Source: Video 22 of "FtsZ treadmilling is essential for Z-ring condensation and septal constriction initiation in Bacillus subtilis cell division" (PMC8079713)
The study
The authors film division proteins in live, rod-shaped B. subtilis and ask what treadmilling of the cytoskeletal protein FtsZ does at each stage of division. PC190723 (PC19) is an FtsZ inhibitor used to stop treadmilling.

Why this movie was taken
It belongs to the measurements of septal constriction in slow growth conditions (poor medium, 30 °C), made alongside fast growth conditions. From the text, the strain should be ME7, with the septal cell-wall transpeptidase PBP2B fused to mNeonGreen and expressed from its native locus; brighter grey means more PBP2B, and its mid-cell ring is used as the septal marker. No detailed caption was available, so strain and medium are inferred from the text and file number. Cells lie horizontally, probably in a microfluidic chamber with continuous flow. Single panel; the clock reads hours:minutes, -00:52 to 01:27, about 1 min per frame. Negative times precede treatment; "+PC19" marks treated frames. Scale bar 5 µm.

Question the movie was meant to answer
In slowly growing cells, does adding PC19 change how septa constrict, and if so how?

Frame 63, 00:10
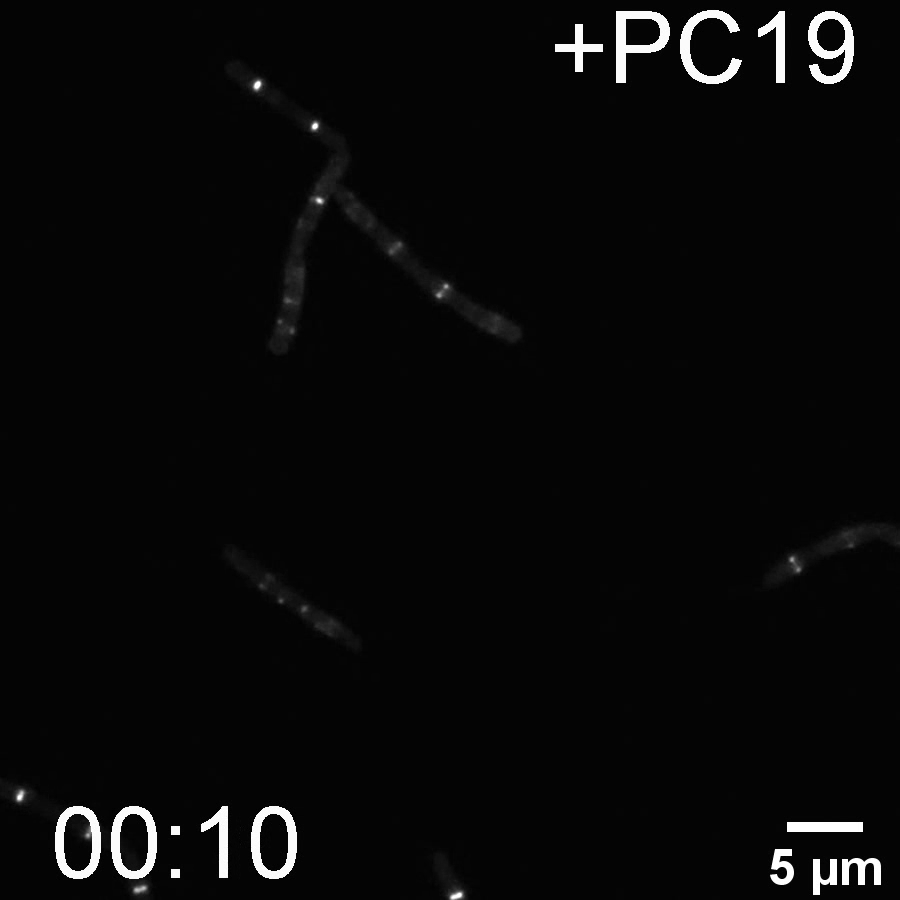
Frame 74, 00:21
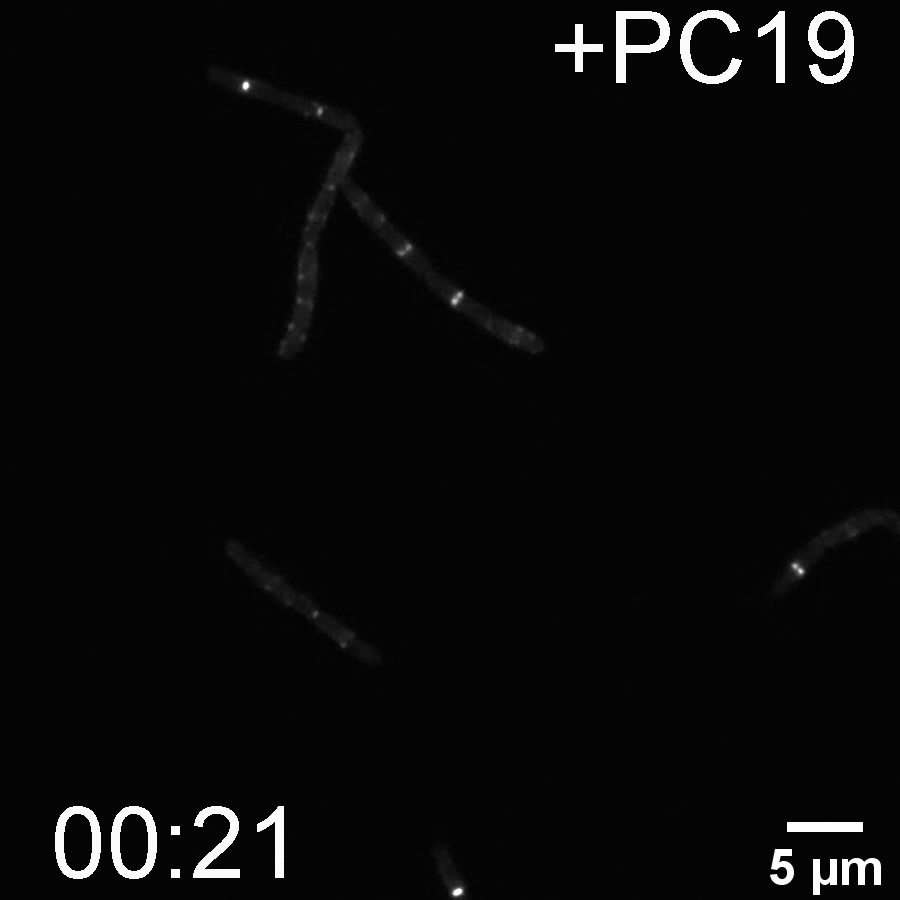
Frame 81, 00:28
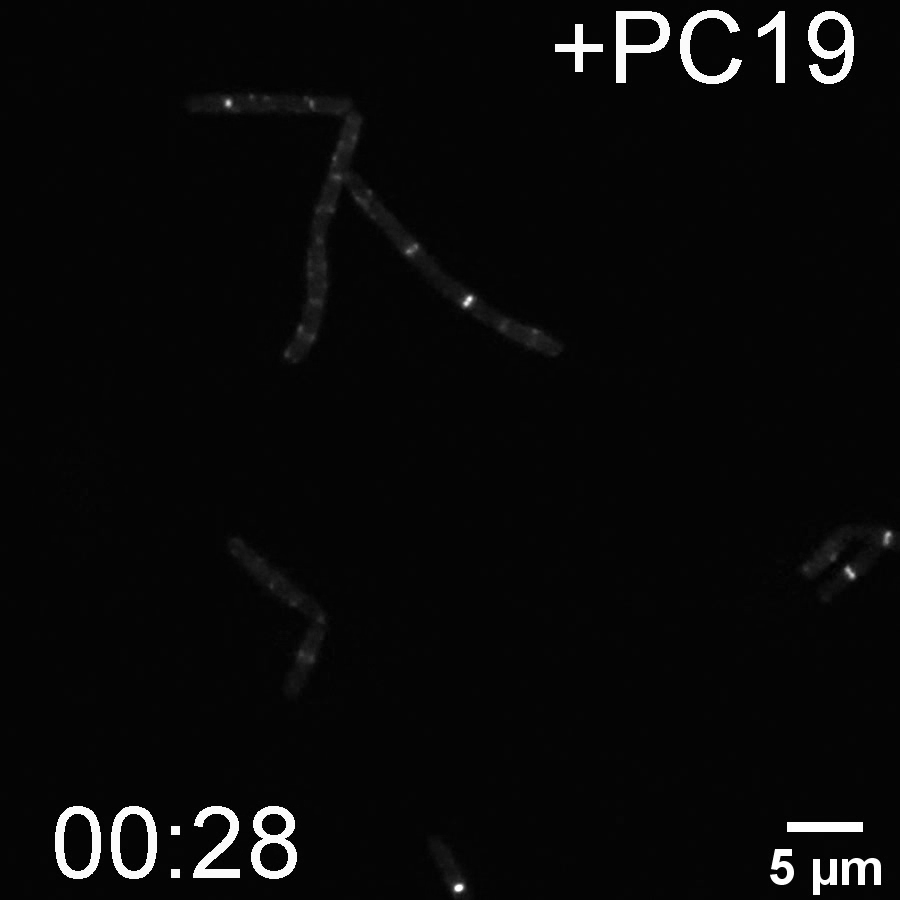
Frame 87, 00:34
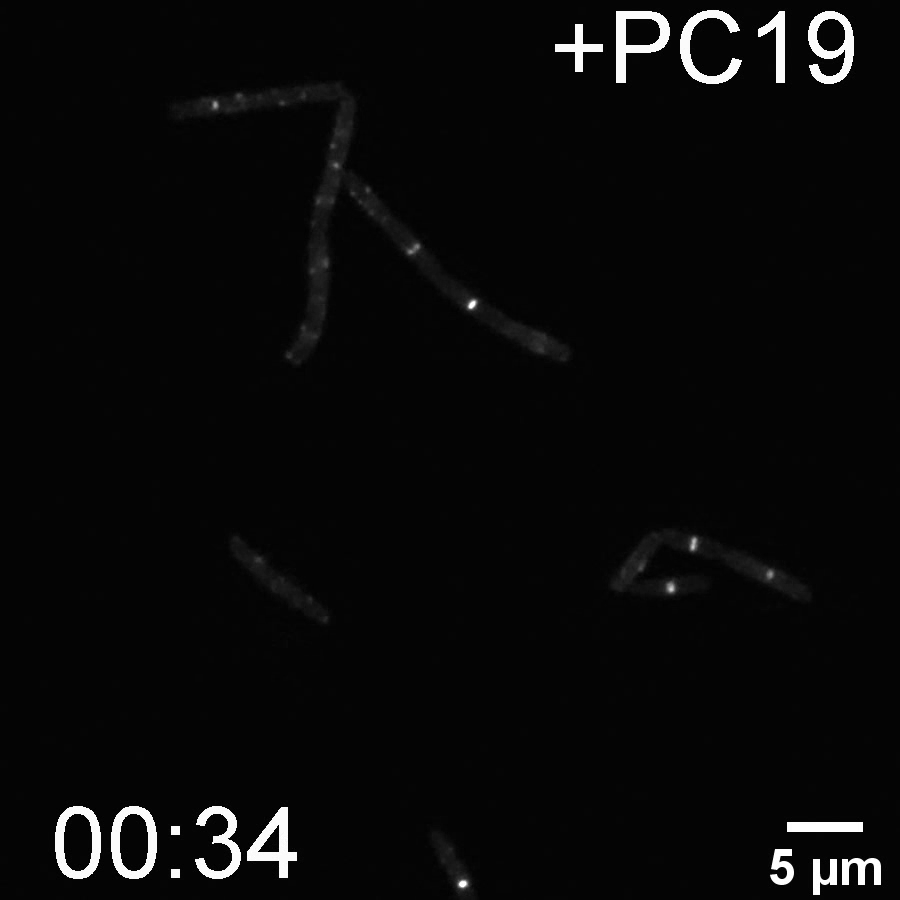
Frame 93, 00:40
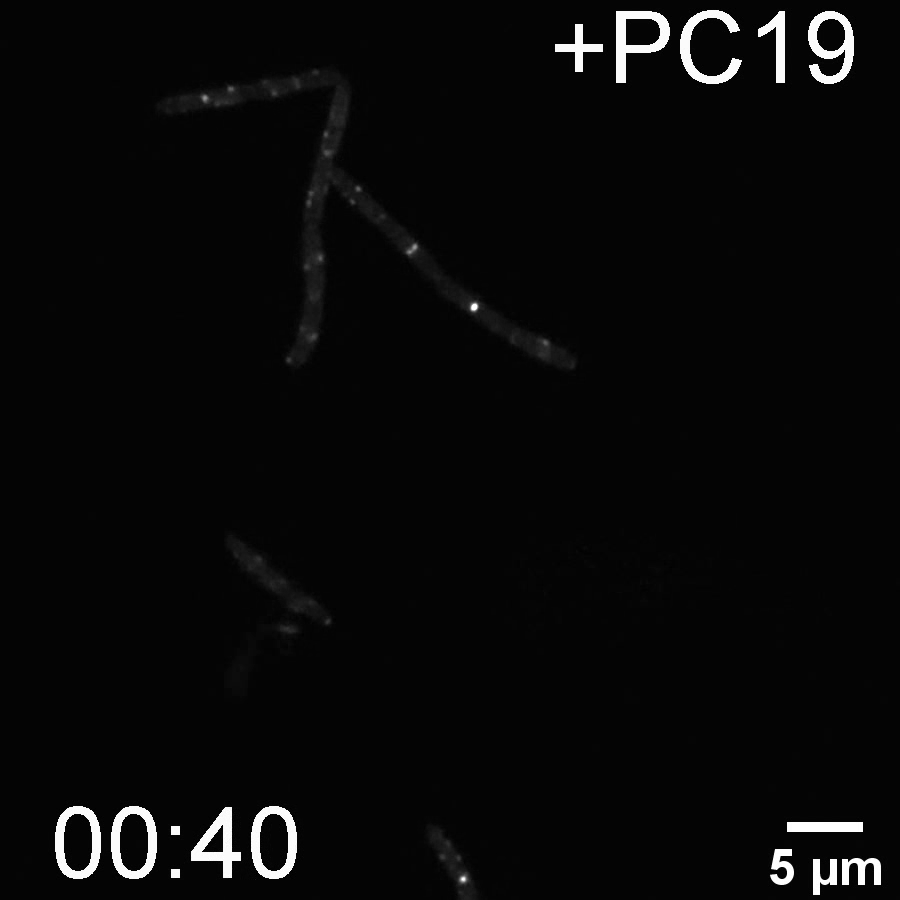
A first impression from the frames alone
PBP2B is retained longer and released more slowly from nearly closed septa when FtsZ treadmilling is blocked. Untreated dots stay compact for about 6-9 min, then lose most of their PBP2B in 1-2 min. Under PC19, rings that became dots with the drug present stay compact for about 16-20 min and fade over several minutes. The two-ring chain's inner dot is compact from about 00:50, dims from 01:06 and is lost only near 01:16. The question concerned constriction rate, but here the clearest change is in the terminal step. Inference: treadmilling may help dismantle the division machinery, or the last pore may seal slowly so that the machinery waits. The single-septum dot, already compact when the drug arrived, broke up by about 00:03-00:10. The delay may therefore be greatest for septa that reach the dot stage without treadmilling.

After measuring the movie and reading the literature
Drug-blocked septa release their wall enzyme slowly
In dividing Bacillus the wall-building enzyme PBP2B normally leaves a nearly closed septum within a minute or two, but in two movies in which the FtsZ drug PC19 was added, septa finishing under the drug lost it over about 2 to 17 minutes; why is untested.

No supplied movie shows PBP2B with solvent alone, and no marker shows when a septum seals. The slow release is therefore seen; its cause is not.

When a B. subtilis septum closes, its transpeptidase PBP2B gathers into a bright dot and then leaves. The first reader saw that departure drawn out under PC19, which stops FtsZ treadmilling. In this slow-growth movie, 6 of 6 septa finishing before the drug lost PBP2B from 70 to 35% of plateau in 0.8-1.8 min. Six of six usable septa finishing under it took 5-17 min, and those leaving after +10 min stayed dots for 11-22 min instead of 8-10. One event was dropped because it was an open ring with a broken track. Fits ignoring saturated pixels agree. Bleaching and accumulated exposure do not explain it: cell-body signal does not fall, and pre-drug septa show no trend with time. A septum already compact at drug arrival was slowed as well, so the reader's idea that only septa formed without treadmilling are strongly delayed is weakly supported.

In the fast-growth movie of the same strain, 14 of 14 pre-drug septa took 0.7-1.6 min and 16 of 16 later ones 2.0-7.3 min. Dwell there is less clear. The two-colour movie, with three untreated and three treated septa, does not show the effect clearly.

The paper reports a 1.16-fold (slow growth) or 1.50-fold (fast) lengthening of constriction, plots PBP2B after PC19, uses PBP2B departure as a completion marker, and cuts data after the drop. I found no release rate under PC19 there. The loss is slowed about 6- and 4-fold, more than the published slowing predicts.

I favour slow, indecisive closure of the last pore. The nearest paper I opened found PBP2B moving more slowly in PC19, and two septa nearly closed when PenG blocked synthesis kept a compact spot for 26-30 min. Yet that also means slow release is not special to treadmilling arrest. DMSO or the medium switch stays open, since DMSO slows constriction in unadapted cells. Active dismantling by FtsZ is less favoured: FtsZ left before PBP2B in 4 of 4 untreated septa and clearly in 1 of 3 treated ones, while the other two lost both nearly together.

Five literature searches found no report of PBP2B release rates under treadmilling arrest. What is left as new is the slow release itself, in two movies of one strain.

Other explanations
1. Stress, DMSO or the medium switch, not treadmilling arrest: about 25%, not excluded. For: DMSO alone slows constriction in unadapted cells (Supp. Fig. 25); legends do not say whether these cells were pre-adapted; the switch uses a pressure pulse; slow loss also follows PenG. Against: still present 69 min after the drug in SV22; pre-adaptation removed the DMSO effect on constriction.
2. Treadmilling dismantles the machine, or PC19-stabilised FtsZ tethers PBP2B (first reader's main inference): about 20%. For: in 2 of 3 treated SV20 septa FtsZ and PBP2B fall within about 0-3 min of each other. Against: FtsZ falls first in 4 of 4 untreated septa (by 2-5 min where both falls are seen), and by 5-8 min in 1 of 3 treated. Too few to decide.
3. No sink, because new rings do not form under the drug: about 7%. Not measured.
4. Imaging artefact: about 3%. Bleaching, dose, focus and clipping checks argue against.

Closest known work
Nearest opened: PMC10994842 (passages). Same laboratory's topic, protein and drug: PC19 slows but does not stop PBP2B movement. What is left as new: slower loss of PBP2B from the nearly closed septum.
PMC8079713 (source, opened): same movies; slower constriction, not slower release.
PMC7921118 (opened, passages): septa with PBP2B finish division when ADEP depletes FtsZ; no release rate in the passages read.
PMC2844427 (search abstract only): MinCDJ promotes divisome disassembly; different cause.
PMC7078482 (search abstract only): polar FtsZ rings persist without MinD; different protein and perturbation.

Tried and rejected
Against or weak for my reading: SV20 does not clearly repeat it. SV21 dwell: medians 2.4 (n=13) and 4.6 (n=12), p=0.03, with wide overlap; widths near the 520 nm cutoff break runs, so it is unreliable. One of 13 untreated SV14 septa took 4.0 min. The SV22 0.8-min event was excluded with reason. PenG also gives slow loss (median 6.5, n=14 automatic), but strips show mostly open rings, some cut-off tracks, and a bright spot moving out of view behind the 1.2-min value; I therefore no longer use that median as evidence about closing septa.
Rejected as causes: bleaching, elapsed dose (SV22 p=0.87, SV21 p=0.60, SV14 p=0.17), brightness of treated dots (SV22 p=0.38, SV21 p=0.41); saturation.

